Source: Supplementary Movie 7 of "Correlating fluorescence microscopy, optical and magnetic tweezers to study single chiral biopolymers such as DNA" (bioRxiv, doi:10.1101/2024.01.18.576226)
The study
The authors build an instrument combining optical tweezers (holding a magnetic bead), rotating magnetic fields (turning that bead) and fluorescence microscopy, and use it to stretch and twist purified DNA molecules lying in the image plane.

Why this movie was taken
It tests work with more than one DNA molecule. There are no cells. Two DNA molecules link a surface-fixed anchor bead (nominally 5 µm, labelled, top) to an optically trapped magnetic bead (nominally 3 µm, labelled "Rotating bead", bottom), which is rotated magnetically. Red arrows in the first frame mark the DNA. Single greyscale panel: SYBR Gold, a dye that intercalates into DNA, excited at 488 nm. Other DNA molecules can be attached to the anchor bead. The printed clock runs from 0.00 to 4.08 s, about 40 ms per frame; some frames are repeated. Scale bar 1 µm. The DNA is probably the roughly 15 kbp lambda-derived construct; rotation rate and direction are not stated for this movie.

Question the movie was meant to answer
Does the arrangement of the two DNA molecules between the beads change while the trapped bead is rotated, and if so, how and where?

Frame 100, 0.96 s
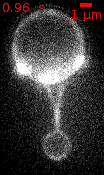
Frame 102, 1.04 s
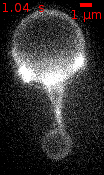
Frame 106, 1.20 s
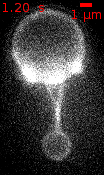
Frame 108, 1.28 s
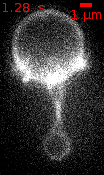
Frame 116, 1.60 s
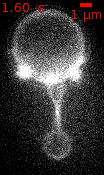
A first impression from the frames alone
The two DNA molecules become paired over a longer stretch, consistent with a growing braid. Seen: the junction of the two arms moves from about 2.0 µm from the anchor in the first half second to about 1.2-1.3 µm in the last cycle. Bead spacing stays steady, and the gain survives each reopening at the magnetic bead. Established: turning one bead of a doubly tethered pair adds crossings. Inference: accumulated crossings are the likeliest cause. Individual crossings are not resolved, and a small approach of the arm bases or loose DNA covering one arm could add to the shift.

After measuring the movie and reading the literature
Two DNA strands zip together as bead turns
In the one bead pair filmed, the point where two DNA molecules meet moves about 1 µm towards the fixed bead in 4 seconds of magnetic rotation, as a lengthening two-strand braid would do, and the authors report this themselves.

When two DNA molecules are tied between the same two beads and one bead is turned, they should wrap round each other, and the place where they part into two arms should move away from the turning bead. The first reader saw this. It is there in the one pair filmed, and it is the result the authors made the movie to show.

The limits come first. There is no reversal and no matched run without rotation, and crossings cannot be resolved. The first half second, when the magnetic bead hardly oscillates, might have served as a control, but the fork may already be moving then: -0.89±0.40 µm/s from seven points, with a delayed start no better than a straight line. The advance is seen; its cause, and that the stem is wound, are inferred.

The first 76 frames are one frozen image; the other 102 are distinct. A Y-shaped fit puts the vertex 2.8 µm from the anchor at first and 1.75 µm at the end. It fell in 8 of 8 successive half-second steps. Without that model, 25 of 25 late frames have narrower arms at one height than the early median. The visible junction, at 5 px separation, moves from about 1.85 to 1.1 µm, close to the reader's numbers. The same fit recovers known synthetic vertices within 0.3 px, except very close to the magnetic bead.

Simple image explanations fail. The beads stay put. The arm bases approach by about 2 px, but imposing that on a fixed vertex, or changing blur, brightness or cover, does not reproduce the shift. Frames with an uncovered arm base alone show it too. Side-by-side sticking without crossings is not excluded.

Brightness of the magnetic bead and lower tether repeats every 0.48 s, which may be a whole or half turn; the advance is about 0.14 µm per cycle.

None of three other movies opened shows a fork under rotation. Supplementary Fig. 14 does: a second pair, turned at 1 Hz, gains a stem within ten frames.

The paper states the finding in Fig. 4g, the Movie 7 legend and Supplementary Fig. 14. One sentence cites this movie for unwinding, opposite to what it shows. Mechanical studies already describe braiding of such V-shaped pairs. Only a trace of fork position is left, from one pair with an uncertain turn rate. Correctly read and already reported: low interest.

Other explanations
1. Sticking of the two molecules side by side without added crossings (about 6%): not excluded by images; reversal would test it. The possible early advance leaves it open.
2. Arm bases moving together (about 3%): separation at row 88 falls about 15% while vertex distance falls about 37%; late base positions, with late line width, on a fixed vertex return row 118. A small part of the raw narrowing near the anchor is due to it.
3. Loose DNA covering one arm (about 1%): uncovered frames alone show the shift, and a synthetic cover moves the vertex only to 117.6.
4. Focus change or bleaching (about 2%): fitted line width sharpens about 6% and tether brightness falls 6%; line widths of 2.44 or 3.2 px and 7% less light leave a fixed vertex in place. Axial tilt of an arm was not tested.
5. Bead approach or loss of tension (about 1%): spacing steady; force was not measured.

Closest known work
PMC10980717 (passages opened): published version of the source, the same finding; nothing qualitative is left as new. PMC13646288 (passages opened) and its preprint PMC11482784 (passages opened): turning braids two DNA molecules with small or large end separations, including a 'V substrate' close to this geometry; same mechanism, but read from torque and extension, not, in the passages read, from an imaged fork. PMC12326010 (not opened, abstract): quadruple-trap DNA braids for topoisomerase II. Charvin 2005 (PMC1305643) and Brahmachari and Marko 2017 (PMC5505651) could not be opened. What is left is only a fork-position trace, not found plotted in the paper.

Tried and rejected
RMS width kymograph: trend weak, because background inflates the width. Advance in steps locked to the cycle: residual amplitude 0.3-0.5 px against sd 1.2 px, not detected. First 0.5 s as a no-rotation control: inconclusive, and if anything the fork already moves. Piecewise rates are uneven: -0.88 µm/s at 0.8-1.5 s, then -0.09 and -0.17. Two-line fits below the junction are unstable and were ignored. One turn or half a turn per cycle: undecided.

